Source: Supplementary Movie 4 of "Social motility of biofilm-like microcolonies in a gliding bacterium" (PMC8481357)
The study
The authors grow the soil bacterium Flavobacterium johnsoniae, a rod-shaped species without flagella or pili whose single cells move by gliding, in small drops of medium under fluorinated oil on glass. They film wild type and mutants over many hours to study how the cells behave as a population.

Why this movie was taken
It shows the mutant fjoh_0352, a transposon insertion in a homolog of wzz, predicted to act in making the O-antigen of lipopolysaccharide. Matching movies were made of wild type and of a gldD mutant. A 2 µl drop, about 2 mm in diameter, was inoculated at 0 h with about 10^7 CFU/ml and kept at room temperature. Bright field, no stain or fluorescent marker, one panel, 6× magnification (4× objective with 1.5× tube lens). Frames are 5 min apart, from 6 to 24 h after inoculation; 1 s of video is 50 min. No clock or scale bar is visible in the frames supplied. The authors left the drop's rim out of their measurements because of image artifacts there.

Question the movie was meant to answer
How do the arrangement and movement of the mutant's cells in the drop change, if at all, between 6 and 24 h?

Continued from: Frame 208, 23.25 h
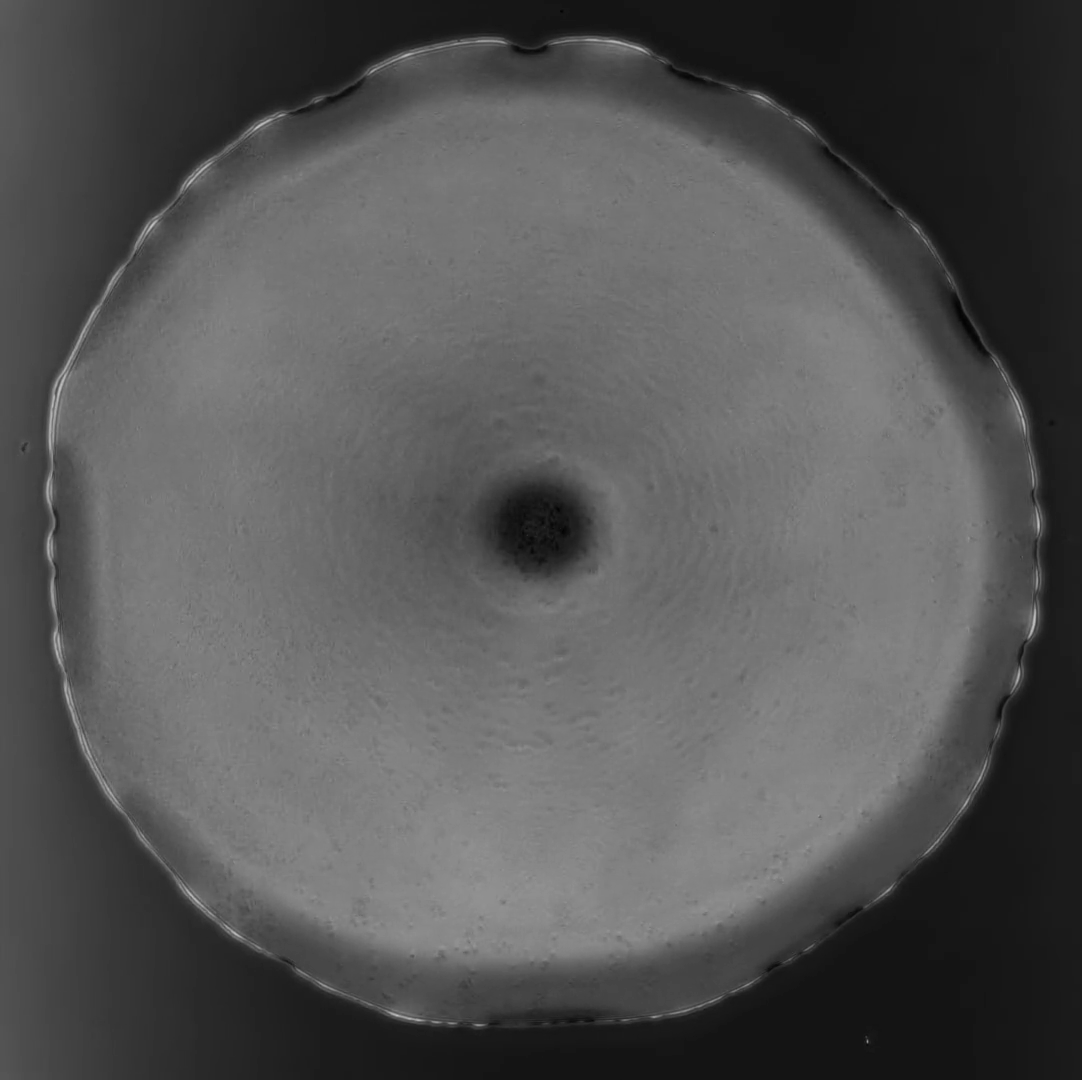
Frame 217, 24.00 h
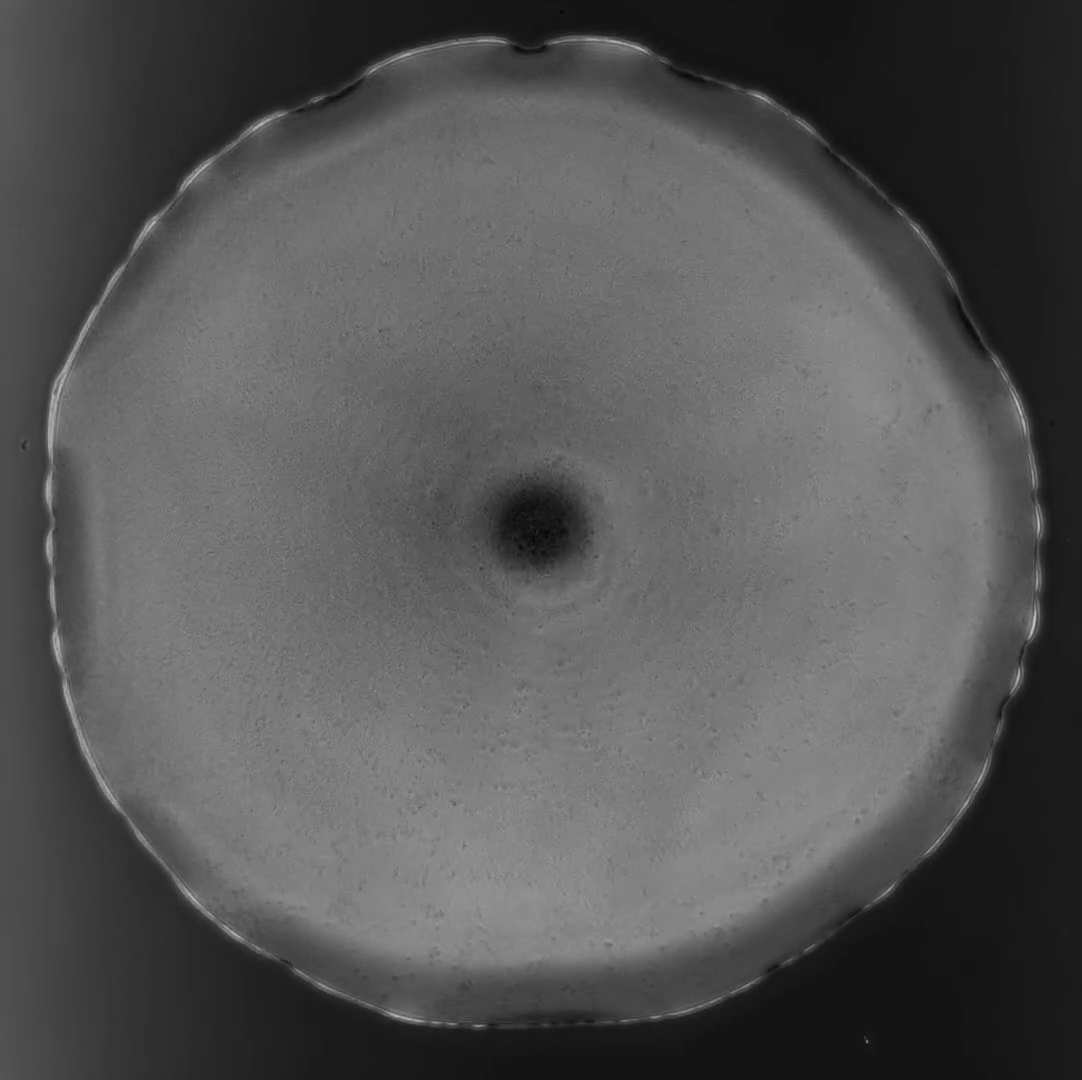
The mutant population stays dispersed to the end: no microcolony re-forms, and nothing fuses or travels as a unit in 45 min. The cells therefore do not rebuild cohesion soon after losing it, which suggests that whatever triggered dispersal, perhaps spent nutrients or oxygen, still holds. A second round after 24 h is not excluded.

Small remnants near the right and lower margins remain in place without recruiting neighbours. Fine grain becomes sharper and more even across the floor, mostly after 23.75 h, as the concentric ripples fade. Freed cells may be settling or spreading more evenly, but a slight focus shift could produce both changes, so this is not evidence of growth or regained gliding.

Over 18 h, the mutant thus goes from scattered cells to mobile, fusing microcolonies and back to scattered cells. Disrupting fjoh_0352 leaves aggregation, collective movement and dispersal possible; only the wild-type movie can show whether it changes their timing or extent.

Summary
The mutant population completes a cycle of aggregation and dispersal within 18 h. At 6 h, rods and tiny clusters lie scattered; by 8.25 h, dozens of round microcolonies have formed, by merging and probably by recruitment and division. These travel unevenly at up to about 20 µm/min, probably moved by cells at their base, though currents are not excluded. On contact, they fuse into spheres of roughly summed volume, so cells adhere yet exchange neighbours. Separate bodies fall from about 100 to 36 at 10.5 h, 29 at 12 h, 21 at 14 h and 14 by 16 h, the largest exceeding 200 µm. From about 15 h, remaining loose cells seem to condense into small second-generation clumps. From about 16.5 h, microcolonies probably shed cells, while a last large fusion still occurs at about 16.6 h. The largest loosen in place from about 18.3 h and the small ones from about 19.7 h, and by 22.5 h only remnants persist. Fine grain, probably freed cells, covers the floor until 24 h. Shortage of nutrients or oxygen is a possible trigger.

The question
The movie answers clearly for arrangement. The mutant's cells go from scattered (6.00 h) to many microcolonies (8.25 h), fewer and larger ones (14.00 h), compact bodies amid released grain (17.08 h), then dispersal (24.00 h). Colony movement also changes: mean speed falls from about 7 µm/min at 8–9 h to 3–4 at 12–16 h, about 1.5 at 17–18 h and almost none by 20 h. Single-cell gliding is unresolved, so what drives colony travel, and whether cells glide after dispersal, stay open. In the matching wild-type drop, microcolonies reach 40 µm about 1.5–2 h later, stay more numerous, move near 1 µm/min and remain as pale patches at 24 h; the gldD drop forms none. The mutant thus appears to aggregate earlier, travel faster and disperse more completely, but with one drop of each strain replicates are needed.

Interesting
First, microcolonies behave like viscous droplets: most small pairs round up within 5–15 min, but the roughly 220 µm product needed over 30 min (15.17–15.75 h). Cohesion could act like surface tension, with cells or matrix flowing. Confidence is high for the fusion, moderate for the size dependence. Two-strain labelling and relaxation times across sizes and gliding mutants would test it.

Second, young clumps disperse alongside old, large bodies, mostly by about 22.5 h. This suggests a drop-wide trigger, with large bodies perhaps reaching the threshold sooner. Confidence is moderate for the timing, low for the cause. Oxygen sensors, fresh or spent medium swaps, and viability stains to exclude lysis would help.

Third, neighbouring microcolonies stall, reverse or diverge, and even close approaches can end apart (14.25 h). This suggests fluctuating local traction without long-range attraction; confidence is moderate. In other work, base cells attached by one pole move such microcolonies (PMC10936215), and CCCP, which collapses the proton motive force, stops single-cell gliding (PMC8986121). In the separate CCCP movie of this mutant, colonies at 15–18 h move at about half the speed or less, which fits but does not prove motor-driven travel. Tracer beads would reveal currents.

